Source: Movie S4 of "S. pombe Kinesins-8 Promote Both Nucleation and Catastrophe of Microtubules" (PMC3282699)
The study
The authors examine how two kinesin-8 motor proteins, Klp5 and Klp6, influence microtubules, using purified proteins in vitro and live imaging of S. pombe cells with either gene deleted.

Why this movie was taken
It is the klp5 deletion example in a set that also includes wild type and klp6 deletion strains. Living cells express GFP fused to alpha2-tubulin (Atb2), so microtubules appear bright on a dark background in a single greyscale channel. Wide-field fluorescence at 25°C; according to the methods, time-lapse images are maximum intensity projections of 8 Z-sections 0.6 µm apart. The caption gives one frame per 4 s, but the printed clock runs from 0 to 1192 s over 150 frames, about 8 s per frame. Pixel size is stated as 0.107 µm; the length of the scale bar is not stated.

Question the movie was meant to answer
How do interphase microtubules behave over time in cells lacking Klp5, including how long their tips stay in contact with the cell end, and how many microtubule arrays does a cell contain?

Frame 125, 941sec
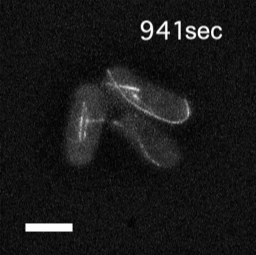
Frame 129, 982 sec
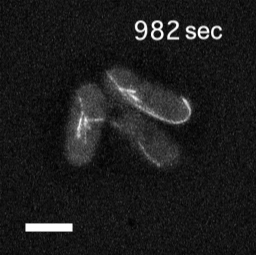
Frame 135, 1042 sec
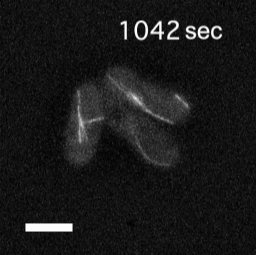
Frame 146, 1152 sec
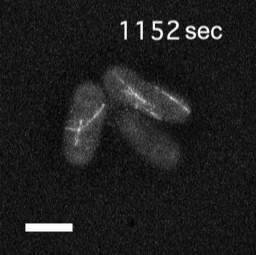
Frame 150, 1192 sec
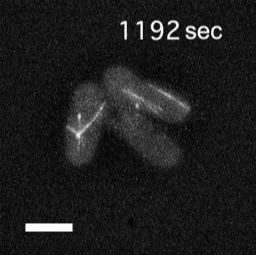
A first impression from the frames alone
An over-long curled microtubule apparently breaks at its sharpest bend, and the detached tip survives as a growing, separate array. Seen: the curl is continuous at 982 s. At 1012 s there is a gap at the bend and a short straight piece on the cortex. The piece persists to 1192 s and lengthens inward along the lateral cortex. Established: long microtubules store elastic energy when bent, and bent lattices can be damaged or severed. Inference: without Klp5, overgrowth around the end could lead to mechanical breakage, and the fragment could seed an array that did not come from a usual nucleation site and points away from its cell end. Such fragments would inflate array counts and could misdirect polarity factors. Local depolymerisation or separation of two overlapping microtubules is not excluded.

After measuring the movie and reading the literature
Over-long yeast microtubule appears to snap
In one yeast cell lacking the kinesin Klp5, a microtubule hooked around the cell end came apart near its sharpest bend within 10 seconds, both parts sprang straight, and the loose end piece shrank briefly and then grew for over two minutes; in a second cell a similar loose piece faded.

In fission yeast lacking Klp5, microtubule tips stay too long at the cell end, and some bend around it. This report asks whether one such hook snapped and what became of its end. Three things it would need cannot be tested here: ends with known polarity, Z-stacks at higher speed, and long wild-type movies containing hooks.

What is seen: of 3 bent tips examined in this movie, 2 developed an internal gap. In the upper cell the hook is unbroken at frames 129-131. Ten seconds later a gap of about 0.9 µm lies at or just short of the sharpest bend, both arms are straighter, and length is nearly unchanged, 6.8 against about 6.5 µm. The gap stays open to the end, with no repeated frame or brightness jump. In the lower cell a gap appears at frames 90-91, the proximal arm straightens and shortens, and the piece fades. The third tip, in the left cell, straightened and shortened without breaking.

Only 1 of the 2 pieces clearly grew: it shrank from 3.2 to 2.0 µm in 20 s, then reached about 4.1 µm by 1182 s. The first reader took this as the old tip growing. Early extension was instead mainly at the new end, or the rod slid; polarity is unknown.

Several measurements go against a simple snap. The hook held similar curvature for about 3 minutes first, the left cell held about 0.9 per µm unbroken, and the second gap came at only about 0.4-0.6 per µm. The new proximal end paused for about 70 s, and the fragment's new end shrank and apparently regrew, neither of which I would expect from cutting one microtubule with its plus end at the tip. The distal part was brighter and later dimmed, suggesting two microtubules there. I put a real break at about 70%, separation of two microtubules at about 22%, and bending force as the main cause at about 50%.

The three other live-cell movies show no clear case, but were checked by eye, are short and mostly lack hooks. A free piece grows in S6 without a break.

The paper draws overgrowth in Figure 8 but, in the passages read, does not mention breakage; its klp5-deletion array number equals wild type. Bent microtubules are known to break in animal cells and in vitro (PMC9719553). What is new is the setting and one followed fragment. Search of the open literature missed older papers. I rate it a new case of a known kind.

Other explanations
1) Two microtubules that met or barely overlapped and came apart: about 22%. For: bright distal 1.5-2 µm moving with the tip; fragment minimum 1.97 µm, about the bright length; fragment-to-proximal density ratio 1.25-1.37 at frames 132-134, 1.19-1.28 at 135-136, 0.83-1.12 at 137-143; the unexpected behaviour of both new ends. Against: a dim stretch is still attached to the bright piece at frame 132, so the gap is not at the edge of the bright zone. A joint below the resolution is not excluded.

2) Severing by light damage or an enzyme rather than force: about 30% of the cause, given a real break. Events came after about 600 and 1000 s of imaging. Untested.

3) Focus or projection effect: about 3%. Against: 8-section maximum projection, lasting gap, shape change of both arms.

4) Catastrophe from the tip: under 5%. Against: tip retained, internal gap.

5) New nucleation unrelated to the hook: under 5% for the initial piece, which is continuous in position with the hook. A free piece does arise and grow in S6 (frames 44-54) after both long microtubules had retracted, so a free growing array is not by itself evidence of breakage. Nucleation on the fragment as the source of later growth is open.

6) Sliding of the whole bundle rather than tip growth before the gap: open, because the bright zone moves with the tip; it does not decide whether a break occurred.

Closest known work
Nearest opened: PMC9719553 (passages). Breaking of taxol microtubules in vitro rises exponentially with curvature; it also quotes breaks in living newt lung cells (7 breaks, 1.4±0.3 per µm) and fibroblasts (24 breaks, 1.5±1.0 per µm). Same: bent microtubules break, including in living cells; event 1 (1.0-1.2 per µm) is close to those values, event 2 (about 0.4-0.6) is well below the newt mean and about one standard deviation below the fibroblast mean. What is left as new: the setting, a hook around the end of a kinesin-8-deleted yeast cell, and one end piece followed through shrinkage and growth.
PMC3282699 (source, opened): overgrowth and longer dwell, no breakage.
PMC6216294 (opened): kinesin-8 at fission yeast cell ends; keyword search for break, sever, curl, buckle, fragment, detach gave no match.
PMC4154295 (opened): longer cortical dwell in mtr1 deletion; no breakage in the passages found.
PMC3989768 (opened): free cytoplasmic nucleation by a modified Mto1/2, relevant to rival 5. PMC2989437 (opened): Mto1 and nucleation sites; no breakage in passages found.
PMC4290452 (abstract only): fission yeast spindles prone to breakage under compression.
From memory, untested: older papers on klp5/6, mto1 and tip mutants with curled microtubules, and laser cutting in this yeast.

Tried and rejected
Tip traces before frame 113 partly failed because a second array touches the region (frames 98-107); the 95-113 rate is not used. Curvature traces failed at frames 84 and 90 (lower cell) and 4, 9, 11, 12 (left cell), where the maximum fell on another crossing. The lower-cell spot at frames 95-100 as a surviving second fragment: identity unsure, not counted. S6 free piece as a break product: rejected, both microtubules had already retracted. S5 left-end remnant, frames 44-49: too faint, not counted. A piece left by the other array that reached the cell end at frames 105-107: tip already bright at frame 104, so not needed, though not excluded. A simple curvature threshold: rejected by the left cell, by event 2 and by the long-held hook. No further measurement could be run for this revision, as the call limit is reached.

